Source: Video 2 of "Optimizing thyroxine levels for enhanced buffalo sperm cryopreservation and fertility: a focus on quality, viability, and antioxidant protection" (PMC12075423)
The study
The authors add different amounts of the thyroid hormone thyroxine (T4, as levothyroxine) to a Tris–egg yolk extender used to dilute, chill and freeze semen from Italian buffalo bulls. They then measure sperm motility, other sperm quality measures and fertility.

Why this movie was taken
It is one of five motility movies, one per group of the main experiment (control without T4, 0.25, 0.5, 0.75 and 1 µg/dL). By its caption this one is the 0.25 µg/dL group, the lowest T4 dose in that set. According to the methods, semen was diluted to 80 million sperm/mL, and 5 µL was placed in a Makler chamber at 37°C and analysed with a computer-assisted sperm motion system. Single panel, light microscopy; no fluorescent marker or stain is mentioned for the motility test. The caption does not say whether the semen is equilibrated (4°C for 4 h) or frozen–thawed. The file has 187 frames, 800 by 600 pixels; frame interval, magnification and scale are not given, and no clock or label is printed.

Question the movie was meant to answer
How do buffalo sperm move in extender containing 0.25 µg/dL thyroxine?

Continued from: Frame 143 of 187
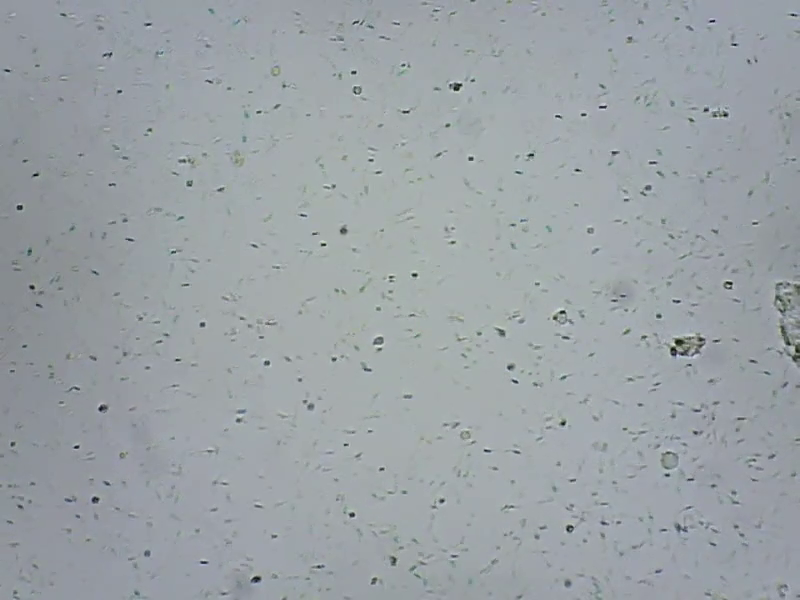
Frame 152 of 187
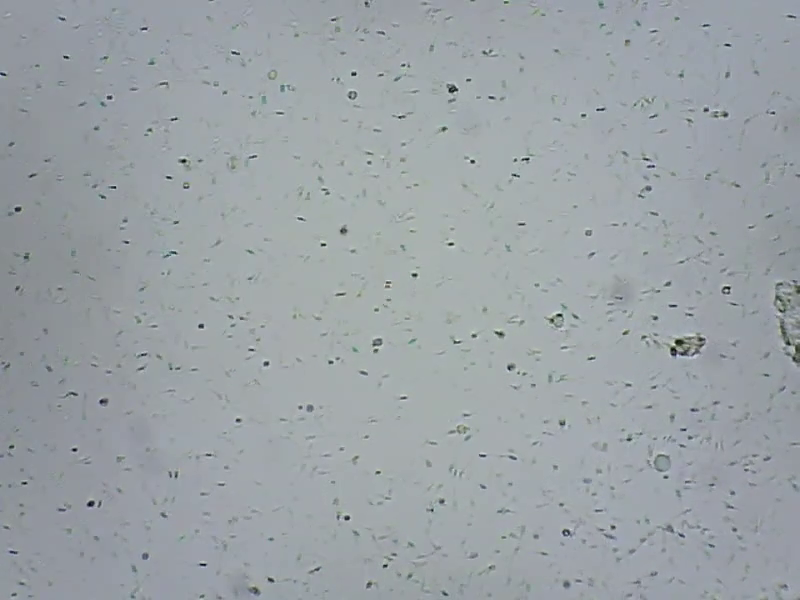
The sperm keep swimming with no visible slowing, and a weakly progressive fraction persists beside them. Small heads redistribute between neighbouring frames, and those crowded below the large pale globule change arrangement continually. Frequent exchange of cells, rather than firm binding, probably maintains this crowding.

In mid-chamber, the two heads creeping past the fixed dark particle keep nearly the same spacing and advance only about as far as nearby globules. Their longer companionship strengthens the reading that little thrust is moving them, whether they share the flow or are joined.

The large pale globule creeps on, while the small dark body just beneath it lags. They are therefore probably not attached, and may lie at different depths. The dark body near the chamber's left side still edges slowly across and partly against the drift, and a globule in the lower mid-chamber does likewise, which fits local stirring or pushing by flagella. No thyroxine effect can be separated.

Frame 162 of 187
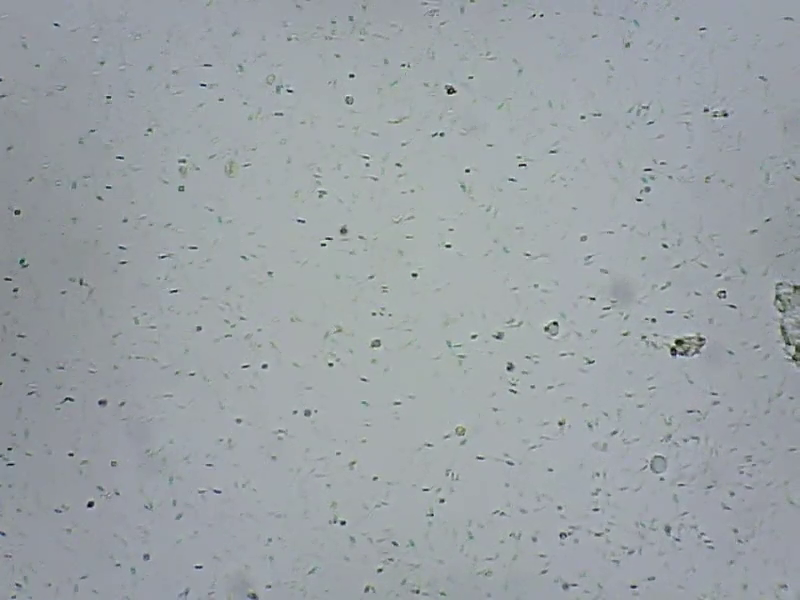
The swimming fraction keeps moving with no visible slowing, and the crowd below the large pale globule disperses again. Its heads are dense at first, then thinner and more evenly spread. A loose row of heads just above that globule behaves differently: it keeps its line through the interval while the heads in its middle gather and change places. Slow or resting cells probably mark the row, with swimmers crossing it. Beside a dark globule upstream of the smaller yolk aggregate, a short row of heads gives way to a different arrangement. The turnover fits motile cells passing through rather than membranes bound by agglutination, though some of the row's members may be stuck.

The weakly progressive fraction persists. Between the large pale globule and a smaller globule upstream, two sharp, elongated heads keep nearly the same spacing and angle throughout, creeping about as far as the globules do. They are probably carried by the fluid with little thrust of their own, although an ineffective beat would look the same. Most free globules continue the slow drift while the large aggregates stay fixed. No thyroxine effect can be separated.

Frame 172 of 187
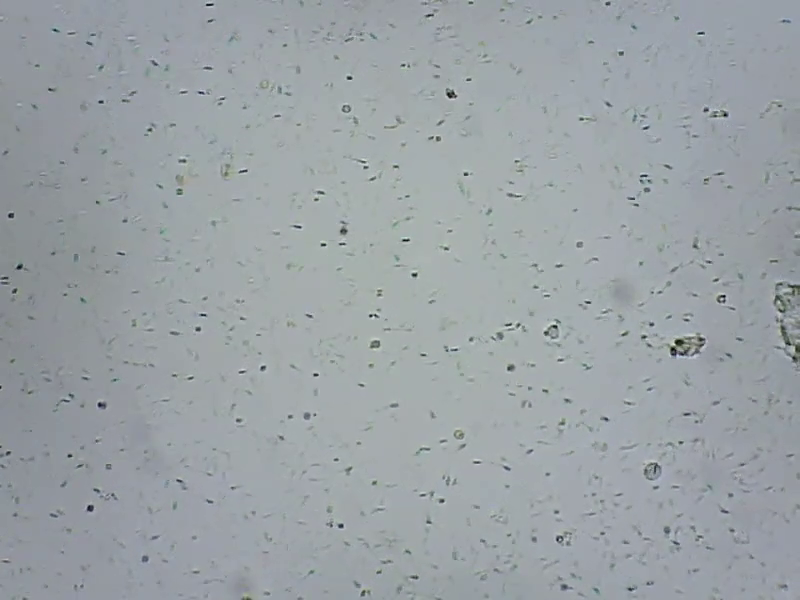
The swimming fraction keeps moving with no visible slowing, and one cell now shows how sperm pass yolk material. A dark, head-like body reaches the rim of the large pale globule midway through, and over the last few frames a dark streak lies across the globule's interior. A sperm has probably swum over or under it, since the globule keeps its round outline and creeps on along the established drift without a visible jolt. Adhesion can't be excluded until the cell leaves. Just above the globule, the loose row of heads keeps its line while its members sharpen, fade and shift slightly, which fits slow or resting cells with a few swimmers crossing.

The weakly progressive fraction persists. The two elongated heads upstream of this globule still keep nearly the same spacing and angle and creep about as far as the small globule beside them, strengthening the case that fluid carries them, though an ineffective beat remains possible. The yolk aggregates stay fixed. No thyroxine effect can be separated.

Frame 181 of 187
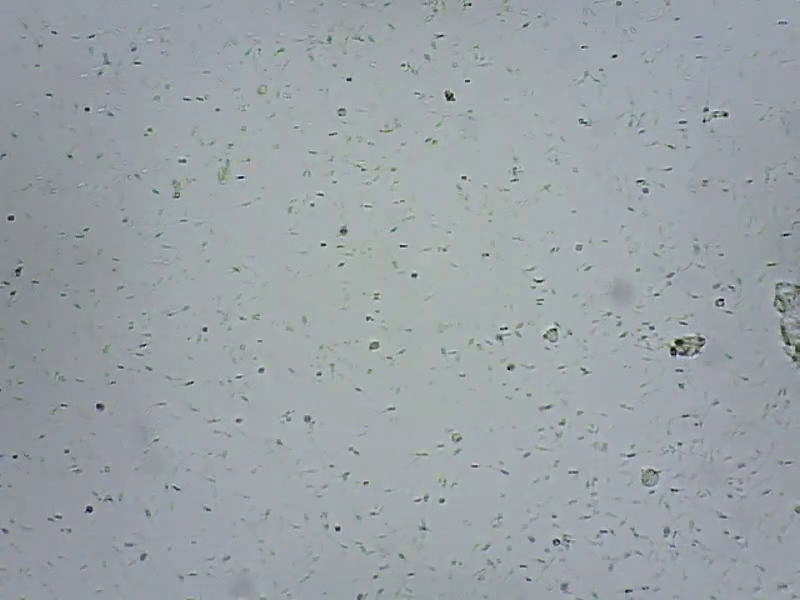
The sperm keep swimming with no visible slowing, and the cell that lay across the large pale globule has left it. Its dark streak fades almost at once and the globule's interior is clear within a few frames, then another streak crosses faintly and dark bodies appear at different points on the rim. This supports passage over or under the yolk material and weakens the adhesion I left open, though a head tilting out of focus could also hide. The globule creeps on along the established drift, so these brief contacts transfer little visible push.

The weakly progressive fraction persists. The two elongated heads upstream of this globule still keep nearly the same spacing and angle, creeping roughly as far as the free globules, while mid-chamber dark particles and the yolk aggregates stay fixed. Fluid transport remains the best explanation, with an ineffective beat still possible. No thyroxine effect can be separated.

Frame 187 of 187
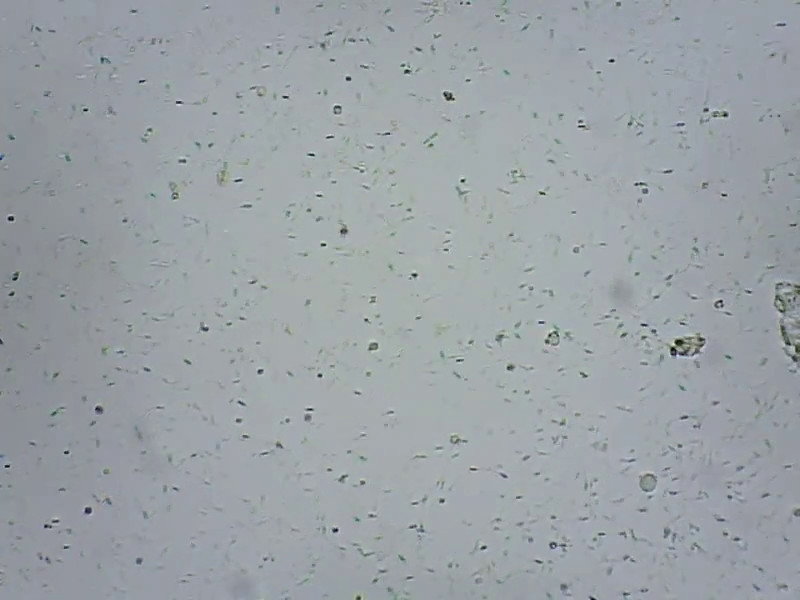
Part of the sperm population keeps swimming to the end of the recording with no visible slowing: some small heads still redistribute between neighbouring frames, so axonemal dynein in this fraction is probably still supplied with ATP.

The weakly progressive fraction persists too. The two elongated heads upstream of the large pale globule keep nearly the same spacing and angle and creep about as far as the smaller free globules. Near the lower left dark globule, two other heads stay side by side, shifting only slightly, while dark bodies beside them disappear within a few frames. Those two could be carried or loosely attached. The large pale globule creeps on with its interior clear, which again favours passage over adhesion.

The movie therefore shows sustained but mixed motility, with no persistent large head-to-head clumps. Most sharp heads are carried with the fluid or held in place, and a smaller group swims about ten times faster than the drift; both behaviours are much the same early and late. Whether 0.25 µg/dL thyroxine changes the swimming fraction or speed needs tracking with a known time and length scale, compared with the untreated control.

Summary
Each buffalo sperm swims when axonemal dynein burns ATP to bend its flagellum. In viscous extender it does not coast, so continued travel implies continued ATP use. Heads lie dispersed and mostly single from frame 1, and two behaviours coexist throughout. A minority of visible heads swim, advancing roughly half to nearly one head length per frame, about ten times faster than the free yolk globules creep. Their step length is much the same early and late, so no slowing is seen.

Most sharp heads make no headway of their own. Well over half can be followed for 20 frames at a time; they move about as far and in the same direction as the globules, and about a fifth of these hardly move at all, probably attached to the glass. They may be dead, inactive or beating ineffectively.

The drift turns during the recording: globules move one way until about frame 42, swing sideways by 56, and from about 66 move sideways and partly back. Carried heads turn with them, which confirms that they are carried. Several crowds disperse, so firm agglutination is unlikely, although a loose row above the large pale globule is long-lived.

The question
The movie answers the question partly. In extender labelled 0.25 µg/dL thyroxine, some sperm swim steadily, but most sharp heads are carried or stationary. No slowing or lasting large head-to-head clumps appear, but the recording's duration is unknown, so endurance cannot be judged.

The movie gives no reliable motile percentage or physical speed: tails are mostly unresolved, fast heads blur or vanish between frames, video compression can leave traces of heads, and the time and length scales are missing. The share of sharp heads that can be followed is therefore a guide, not a motility score. The control recording shows about three times as many head-like bodies per field, so chance matches are more common and the two cannot be compared directly. The movie does not show whether thyroxine changed anything, nor whether chilling or freeze–thawing produced the non-progressive fraction.

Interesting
First, some weakly progressive heads travel in pairs with nearly fixed spacing and angle (frames 143–152 and 162–187). They may be immotile cells sharing one flow, or cells joined by tails or yolk. I am fairly sure they make little headway but unsure why. High-speed phase contrast of the tails, with viability and mitochondrial-potential stains, would separate dead, inactive and tethered cells.

Second, one or two sperm seem to meet a yolk globule only briefly (frames 167–181). Passage above or below is likely; low-affinity membrane contact is possible. My confidence is moderate to low, because tilt can hide a head. Focal stacks and labelled yolk lipoproteins would test it, with yolk-free extender for comparison.

Third, the drift turns through more than a right angle between about frames 42 and 66, yet the shared head orientation hardly changes. The drift therefore does not set the alignment. It may date from loading the chamber; the control shows the same axis, so an imaging cause is also possible. Rotating the chamber on the stage would separate these. Chamber flow is the simplest cause of the turn itself; tracking inert beads with live or immobilised sperm would show whether flagellar stirring adds to it.

